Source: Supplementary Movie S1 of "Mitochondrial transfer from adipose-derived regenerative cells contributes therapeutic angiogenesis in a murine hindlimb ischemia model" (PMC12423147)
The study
The authors work with adipose-derived regenerative cells (ADRCs), isolated from mouse subcutaneous fat and used as a cell therapy for poorly perfused limbs. They ask how these cells act on endothelial cells and macrophages, in a mouse hindlimb ischemia model and in co-culture.

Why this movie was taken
It is a live view of mitochondria in a direct co-culture of mouse ADRCs and human umbilical vein endothelial cells (HUVECs), with no inhibitor or knockdown stated. Before mixing, ADRCs were stained with MitoTracker Red and HUVECs with MitoTracker Green, then washed; overlap of the two colours looks yellow or orange. The co-culture had 12 h of hypoxia before live confocal imaging in a stage-top incubator, 60x oil objective. Single panel; one image every 5 min; the printed clock runs from 0 to about 4 h. Scale bar 20 µm. The words ADRC and HUVEC and a white arrow, visible in the last frame, were added by the authors.

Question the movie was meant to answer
How do the red-labelled and green-labelled mitochondria behave over time in the two cell types, and does either label change its location?

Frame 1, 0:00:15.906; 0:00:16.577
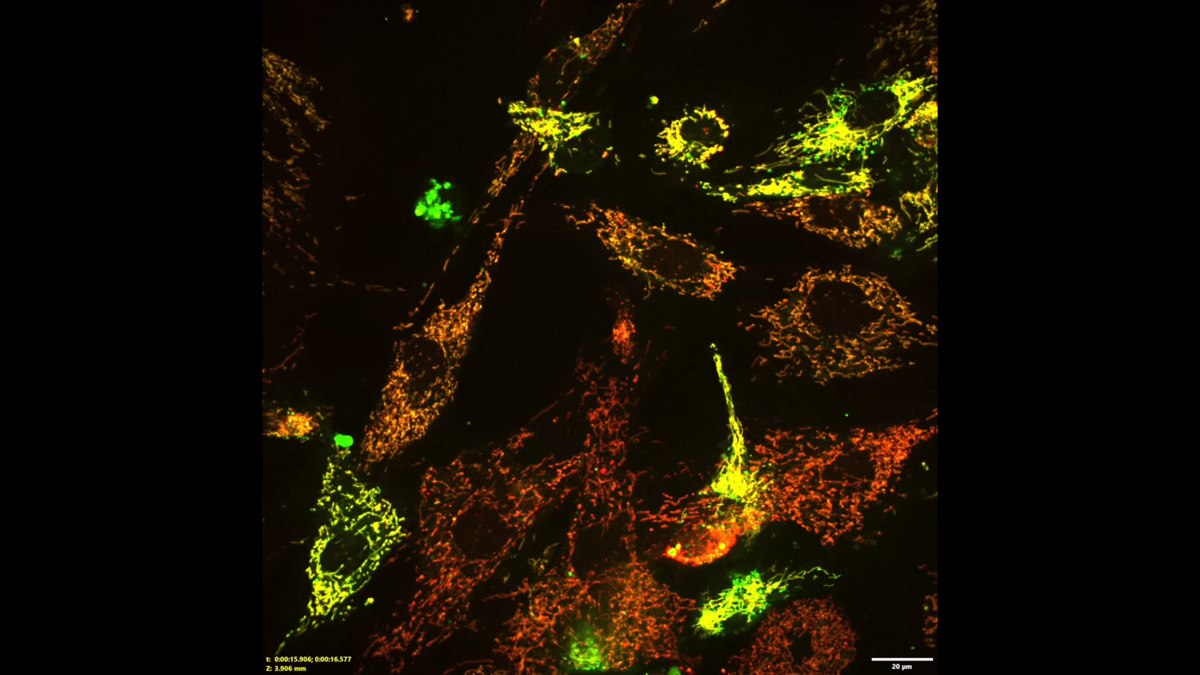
Two cell types share this dish after 12 h of hypoxia: mouse ADRCs, a mixed stromal population from fat, preloaded with MitoTracker Red, and human endothelial cells (HUVECs) preloaded with MitoTracker Green. Mitochondria normally travel along microtubules, fuse and divide within their own cell. In other systems, stromal cells can also pass mitochondria to stressed neighbours through nanotubes, vesicles or fusion, and the movie tests whether either label crosses between these cells.

Most cells still keep extended, thread-like mitochondria around a dark nucleus, so hypoxia has not generally fragmented their networks. Large, spread cells rich in MitoTracker Red are presumably ADRCs, and the cells with strong MitoTracker Green presumably HUVECs. Yet many networks already carry both dyes, often evenly along their threads. Earlier organelle exchange and fusion could explain this, but so could spectral bleed-through or the dyes crossing alone, as both MitoTracker types did from astrocytes to neurons (PMC13030966).

One elongated, double-labelled cell lines a thin process with single-file mitochondria that already reach the edge of a Green-rich cell. Another Green-rich cell sends out a process about 40 µm long, packed with parallel mitochondria, its far end apparently free. Its base overlaps Red-rich neighbours, including a compact cell with diffuse signal and bright globules, possibly stressed or degrading mitochondria. Overlap here could be contact or mere stacking. The rounded Green-bright clumps elsewhere are probably dying cells or debris, but the one beside the compact cell extends long mitochondrial threads and is more likely a living HUVEC.

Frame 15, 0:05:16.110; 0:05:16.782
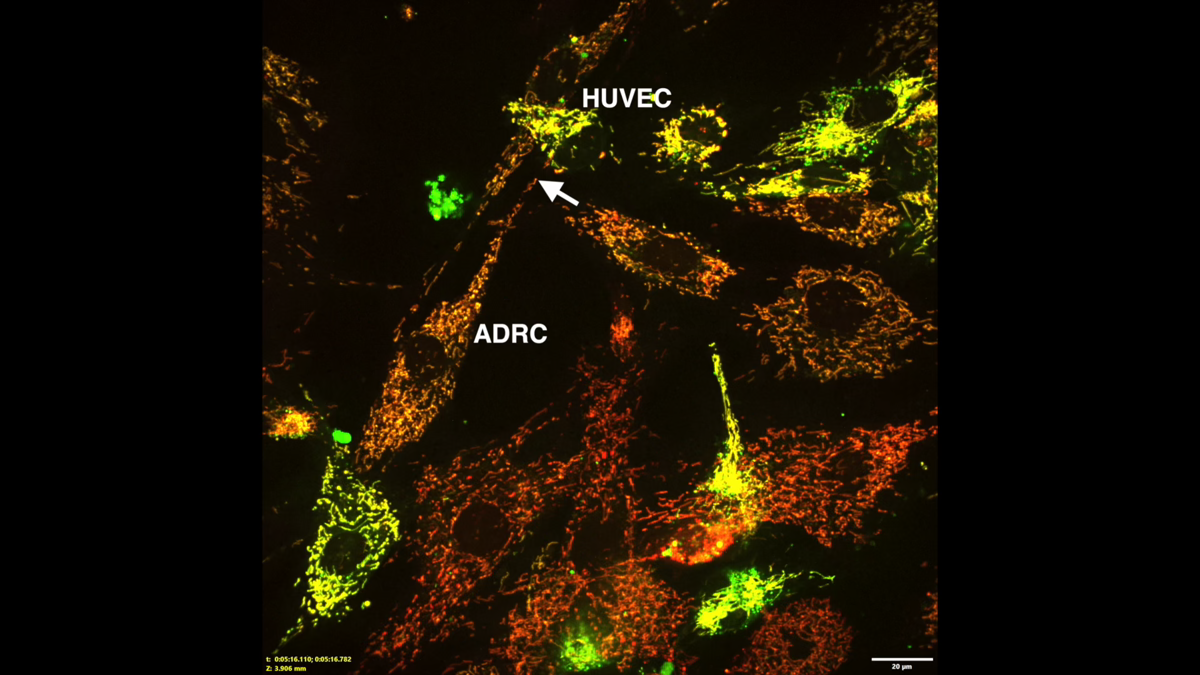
The labelled ADRC's row of mitochondria has drawn apart from the labelled HUVEC, and no handover is visible. At the start a thin, single-file row ran through the ADRC's process up to the HUVEC's edge. Five minutes later its far piece is missing, the row ends in a Red-rich tip at the arrow, and about 5 µm without mitochondria separates the two cells. The missing piece may have slid back along microtubules, merged into the HUVEC's crowded network, or left focus. The short mitochondria that lay across the narrow part have also reorganised. With images 5 min apart, individual organelles cannot be followed, so the direction of travel is unresolved. A membrane bridge to the HUVEC is also unproven, because only mitochondria are stained.

The authors' labels sharpen the earlier identification: this ADRC already carries substantial Green signal and this HUVEC both signals, so dye balance alone is an unsafe guide to identity.

Elsewhere, threads shift locally while cells hold their positions, and the long Green-rich process barely changes. Neither label has clearly moved between cells.

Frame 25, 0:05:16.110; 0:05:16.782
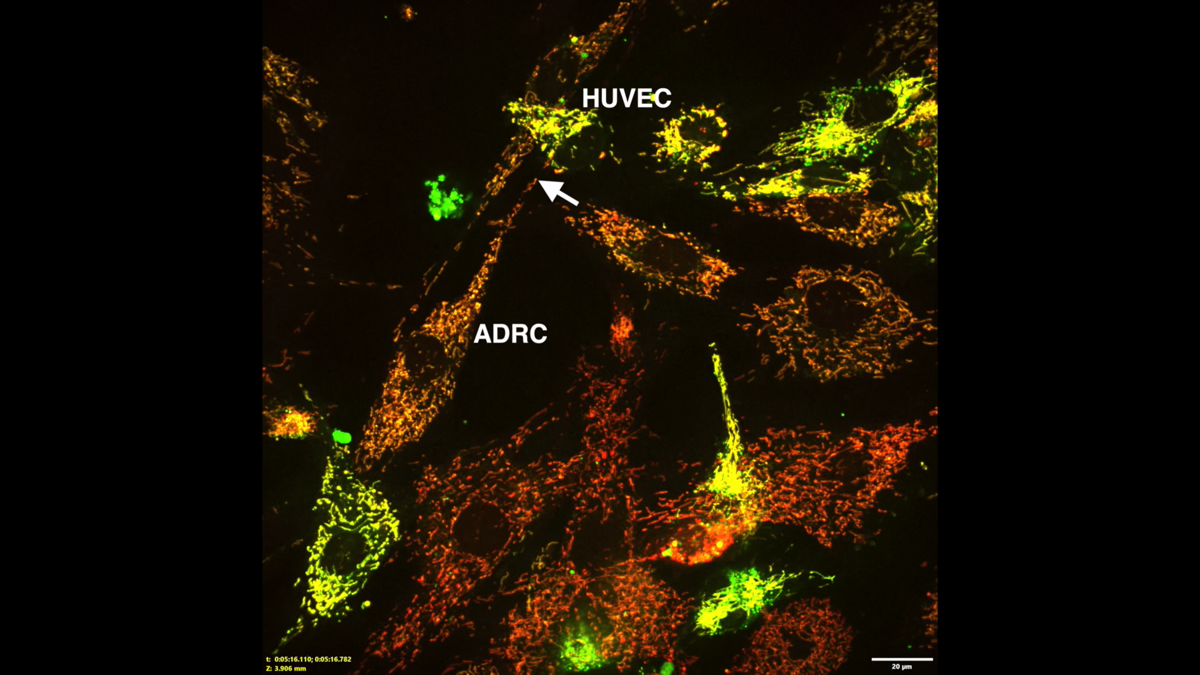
No biological time passes here: the clock stays at about 5 min and every mitochondrion keeps its position, so the movie is being held on one image. The stillness says nothing about whether mitochondria in these cells have stopped moving, and transfer can't be judged from it.

The held view does clarify the anatomy at the arrow. The labelled ADRC's process narrows to a thin row of mitochondria, with those at its tip rich in MitoTracker Red, and the last of them lies several micrometres short of the nearest HUVEC mitochondria. The unstained gap could be cytoplasm without mitochondria, a fine membrane bridge or open space. A second slender, Red-rich process runs alongside and reaches the HUVEC's edge, where it may pass over or under it. Any Red signal appearing in the HUVEC later could therefore come from either neighbour, or simply from overlap.

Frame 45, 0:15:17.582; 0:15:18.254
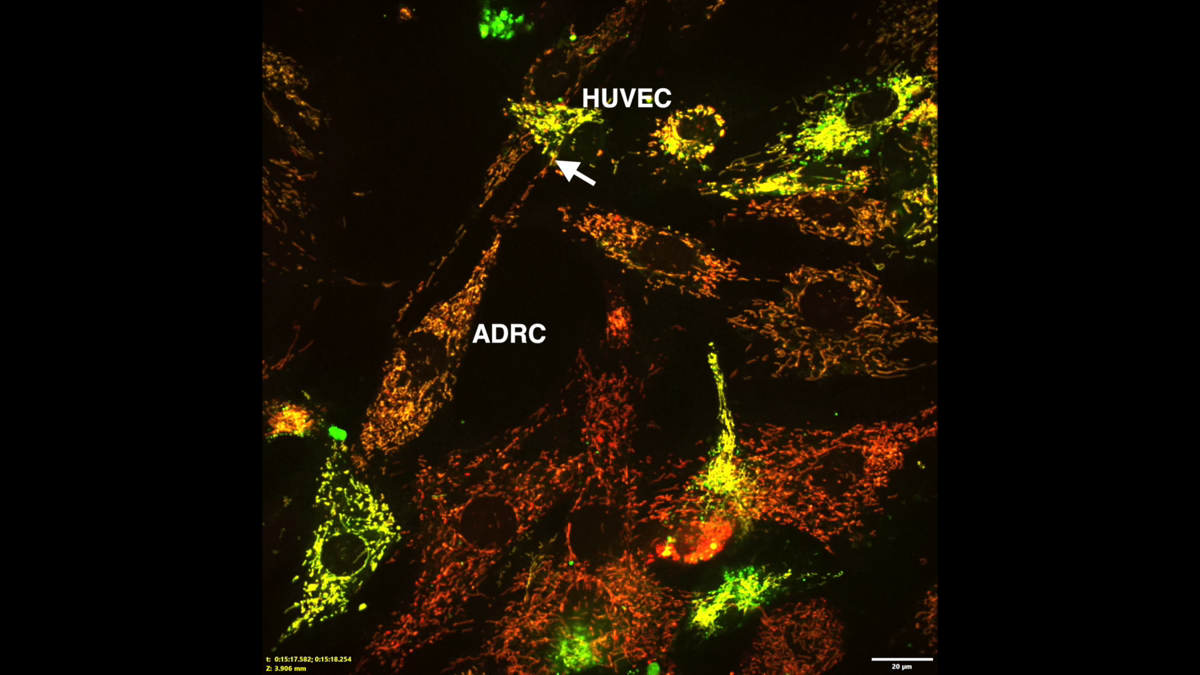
The ADRC's leading mitochondria have again reached the HUVEC's edge, as they had at the start. The gap at the arrow has closed as Red-rich mitochondria moved roughly 8 µm up the thin process, most of it in the last 5 min, until the foremost one meets or overlies Green-rich HUVEC mitochondria. Motor-driven transport along microtubules probably brought them, perhaps with the process itself extending; an average near 1 µm/min suggests stop-and-go transport, since single motor runs in other cells are much faster. Behind them, the row has thinned into separate pieces, as expected if organelles are moving out faster than the cell body replaces them. Delivery into the HUVEC is still unproven: without a membrane marker, the ADRC process could simply lie over or under it.

The rounded Green clump travelled about 60 µm, so it is not attached like its neighbours. It could be drifting debris or a motile cell carrying Green material.

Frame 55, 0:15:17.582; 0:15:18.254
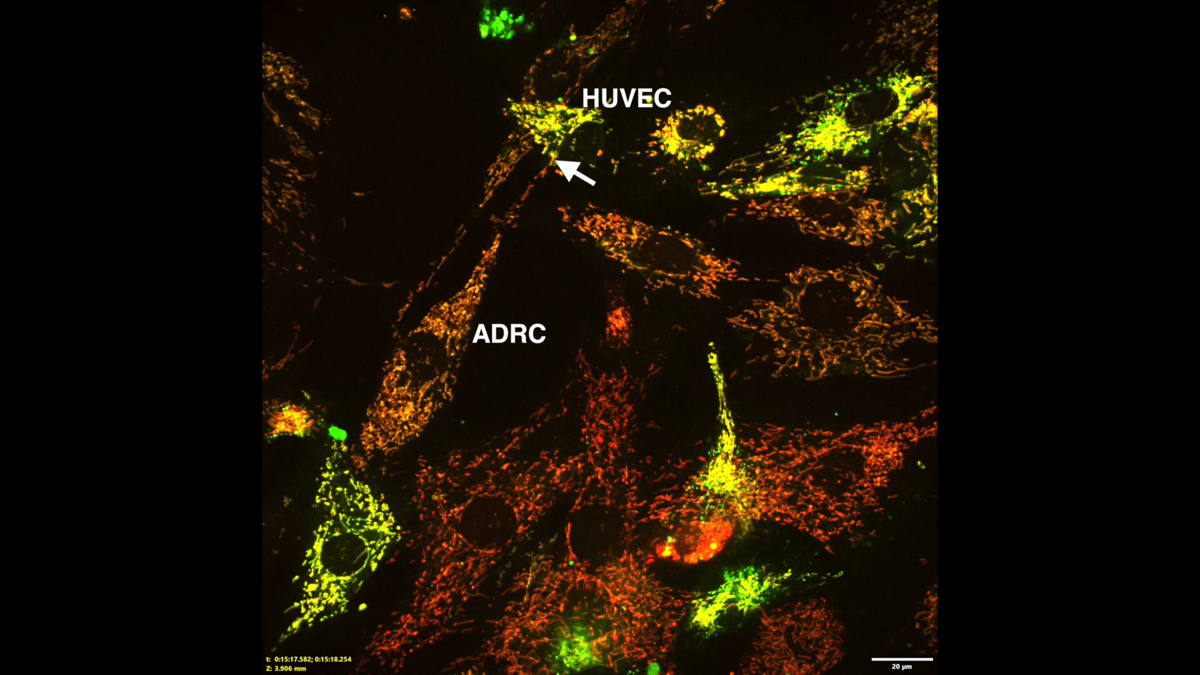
No biological time passes here: the clock is again held at about 15 min and every mitochondrion stays in place, so the apparent contact at the arrow is one sampled moment, and its persistence can't be judged.

The held view shows a second possible route between cells. Three or four short mitochondria, rich in MitoTracker Red, lie end to end between an elongated cell and its spread neighbour, probably inside a process too thin to hold them side by side. Because these two cells carry a similar dye balance, organelles could pass between them without either label revealing it. In the long Green-rich process, mitochondria run parallel along the shaft but are short or rounded at the tip, perhaps fragmented there or seen end-on.

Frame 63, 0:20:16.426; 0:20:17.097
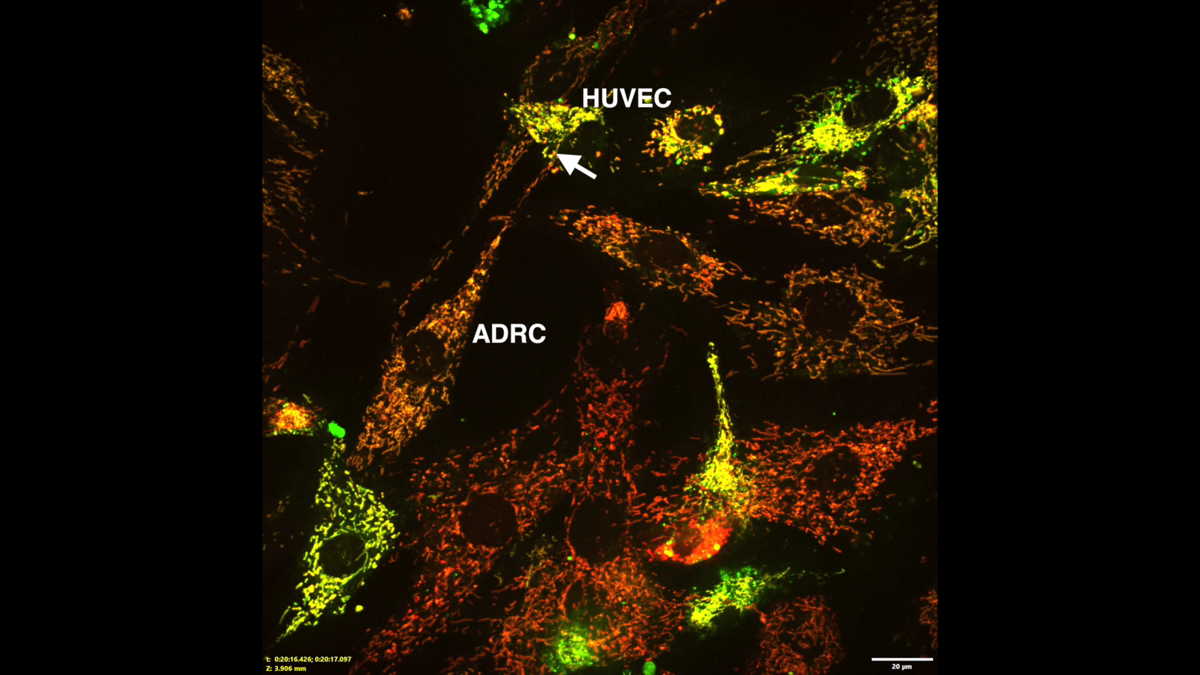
The ADRC appears to be resupplying its thin process, so the depletion described earlier was temporary. Mitochondria from the tapered end of the cell body have moved several micrometres into the process, and the separate pieces beyond them now form a slender, nearly continuous Red-rich row leading to the HUVEC. Microtubule transport probably drives this, with some pieces perhaps fusing or lengthening. Nuclei look sharper in several cells, however, so a small focus shift could also reveal more of the row. The contact persists in a second time point, and a Red-rich spot about 1 µm across now stands out at the arrow among the HUVEC's Green-rich mitochondria. It could be an organelle handed over by the ADRC, the tip of the ADRC's process overlapping the HUVEC, or one of the few Red-rich bodies this HUVEC already carried, shifted to its edge. The five-minute gap hides which.

The Green-rich process keeps its length and free tip while mitochondria rearrange inside, suggesting a stable process with active internal traffic. Red-rich threads cross its base, where overlapping cells remain the simplest explanation. The Green clump moved only about 6 µm this time; its slowing fits either intermittent cell migration or debris that drifts and catches.

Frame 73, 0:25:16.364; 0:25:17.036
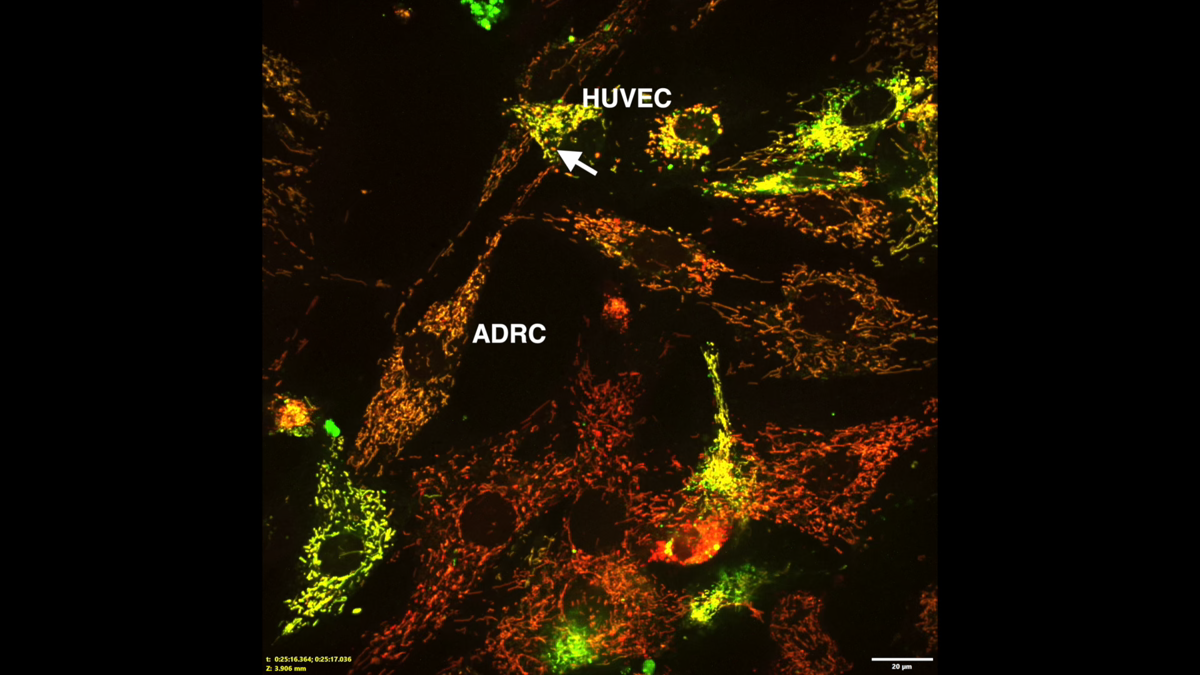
The Red-rich spot at the HUVEC's tip now stands apart from the ADRC's row. It stays at the arrow, within about 1 µm of where it lay before, while the row still lines the thin process but ends 4 to 5 µm short of it. That fits an organelle left in the HUVEC, but its crossing was not seen, and the HUVEC already held a similar Red-rich body just outside its edge.

The newer change is at the narrow part of that process. An elongated neighbour's tapered end now holds a clearer row of mitochondria, running crosswise to meet or cross the ADRC. Transport along microtubules probably filled it, though slight refocusing could also reveal it. Because crosswise mitochondria were seen here at the start, I may have been wrong to assign them to the ADRC; they may belong to this neighbour, lying over or under it. The two cells carry similar dye, so exchange between them would be invisible.

The Green-rich process keeps its length while mitochondria at its tip spread apart, as if the end has widened or forked. The Green-rich cell beside the globule-filled one dims and its long threads fade, so it is rounding up or leaving focus. The drifting Green clump barely moved.

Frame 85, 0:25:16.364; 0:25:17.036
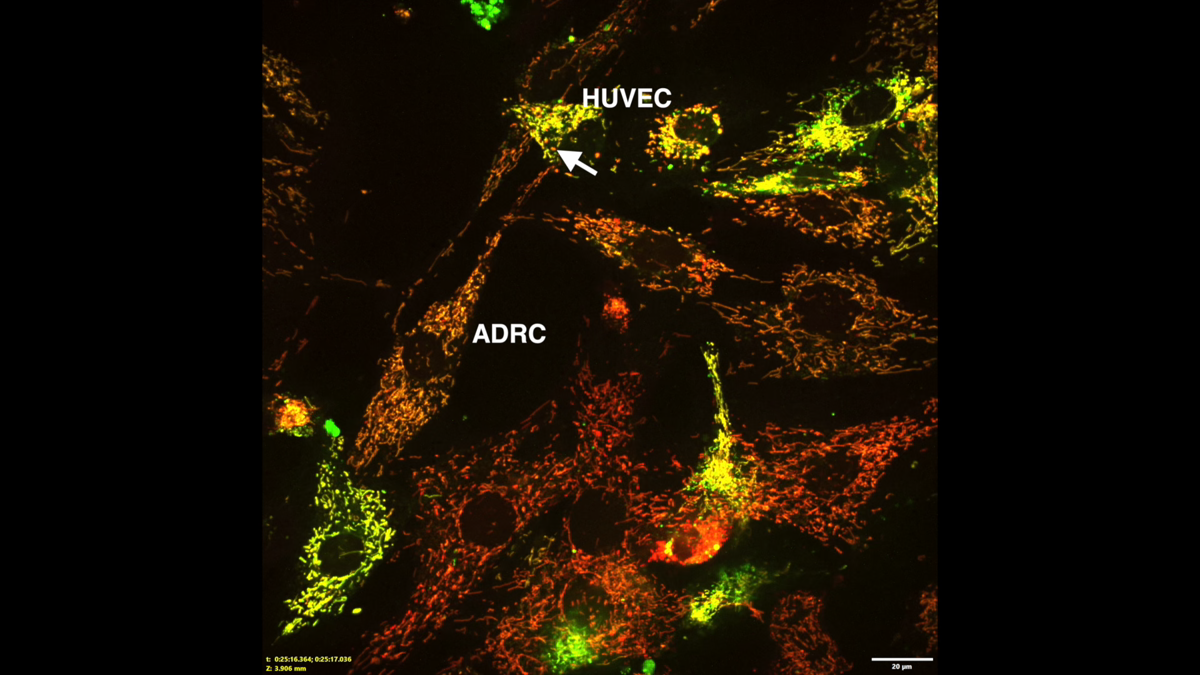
No biological time passes here: the clock is held at about 25 min and every mitochondrion keeps its place, so this adds nothing about whether the ADRC's contact with the HUVEC lasts or whether organelles cross it.

The held view does show that the large Red-rich cells, presumably ADRCs, are not uniformly labelled. A single Green-rich thread, about 5 µm long, lies among Red-rich mitochondria near the edge facing a Green-rich HUVEC, and a loose patch of threads carrying both dyes sits between two nuclei. These could be HUVEC mitochondria taken up earlier that have not fused with the host network, since fusion would be expected to blend the dyes. They could equally belong to a thin HUVEC process lying above or below. Their sharp contrast with neighbouring mitochondria argues against dye leakage or bleed-through as the whole explanation, at least here, because either should tint nearby mitochondria more evenly.

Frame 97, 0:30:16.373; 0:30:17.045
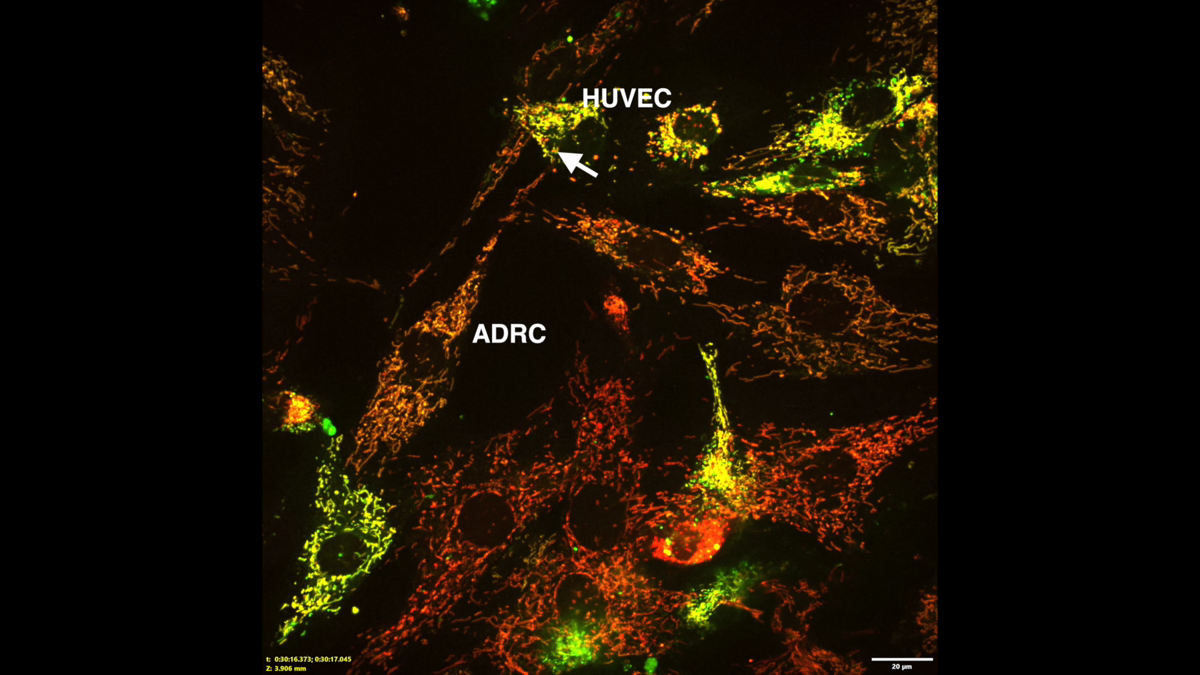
The Red-rich spot in the HUVEC's tip holds its place for a third image, so it is not a momentary overlap, though how it got there was not seen. The ADRC's own row ends several micrometres short of it, and is more broken and bunched around the narrow part of the process. The neighbour's crosswise row no longer stands out clearly past the ADRC, which fits mitochondria shuttling back and forth or a slight focus change.

Inside the large Red-rich cell, the isolated Green-rich thread is now a shorter, compact piece in nearly the same place, while the Red-rich mitochondria around it rearrange. It may have contracted, divided or tilted. Its persistent contrast suggests it hasn't mixed contents with the host network, whether it was taken up or lies in an overlapping HUVEC process.

The most extensive remodelling is in another Red-rich cell beyond the Green-rich patches, where a compact network has opened into sparse, curved threads, probably as the cell changes shape. The Green-rich process keeps its length, and its tip has widened.

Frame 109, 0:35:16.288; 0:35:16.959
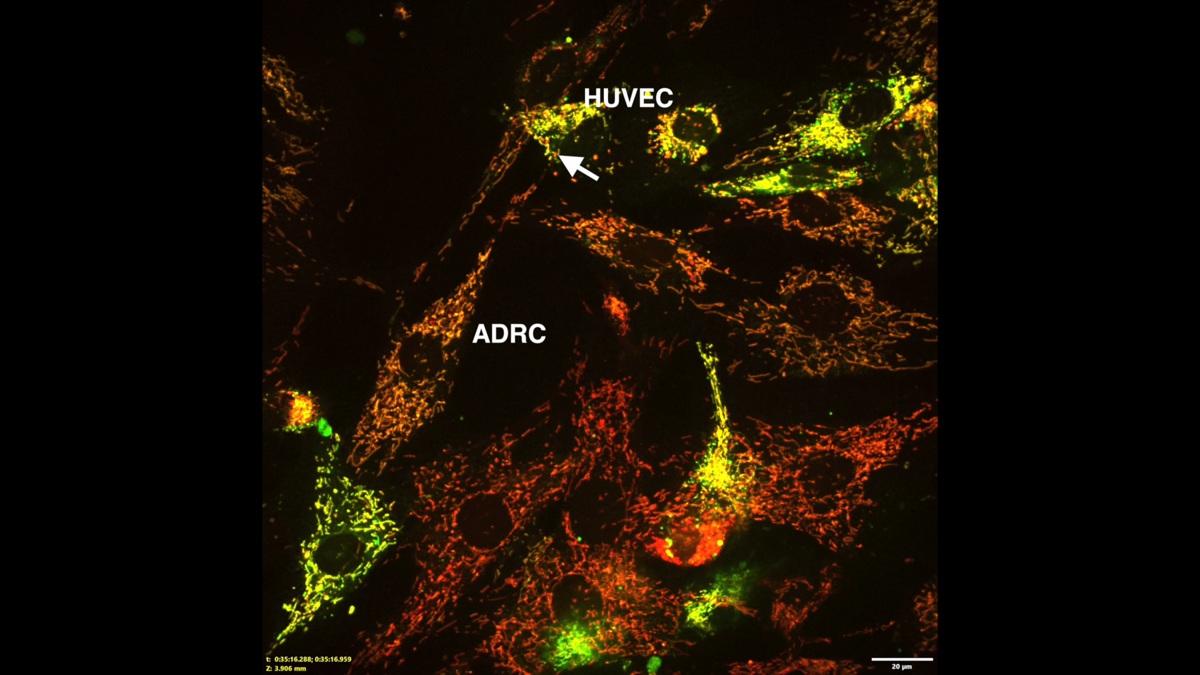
The ADRC's approach to the HUVEC persists, but its mitochondrial supply looks uneven again: the row beyond the tapered cell body has thinned into separated Red-rich pieces. This fits stop-and-go transport in the process, though thin mitochondria could also have left focus. The Red-rich spot in the HUVEC's tip stays at the arrow, compact and clear of the nearest ADRC pieces, so it does not depend on a filled row beside it. Other Red-rich bodies lie beside the HUVEC, and the spot could have come from these as easily as from the ADRC.

Beside the base of the Green-rich process, curved threads carrying both dyes stand out more clearly among Red-rich neighbours. Fusion after transfer could mix the dyes, but stacked cells or refocusing are as likely. The process itself keeps its length.

In a strongly Green-labelled cell, presumably another HUVEC, longer threads now line up along a tapering extension, probably on microtubules. The Red-rich network that had opened out is now more compact, so that change was at least partly reversible or focus-dependent.

A blurred Green clump lies about 40 µm from its former position; if it is the same one, loose debris drifting above the cells becomes likelier.

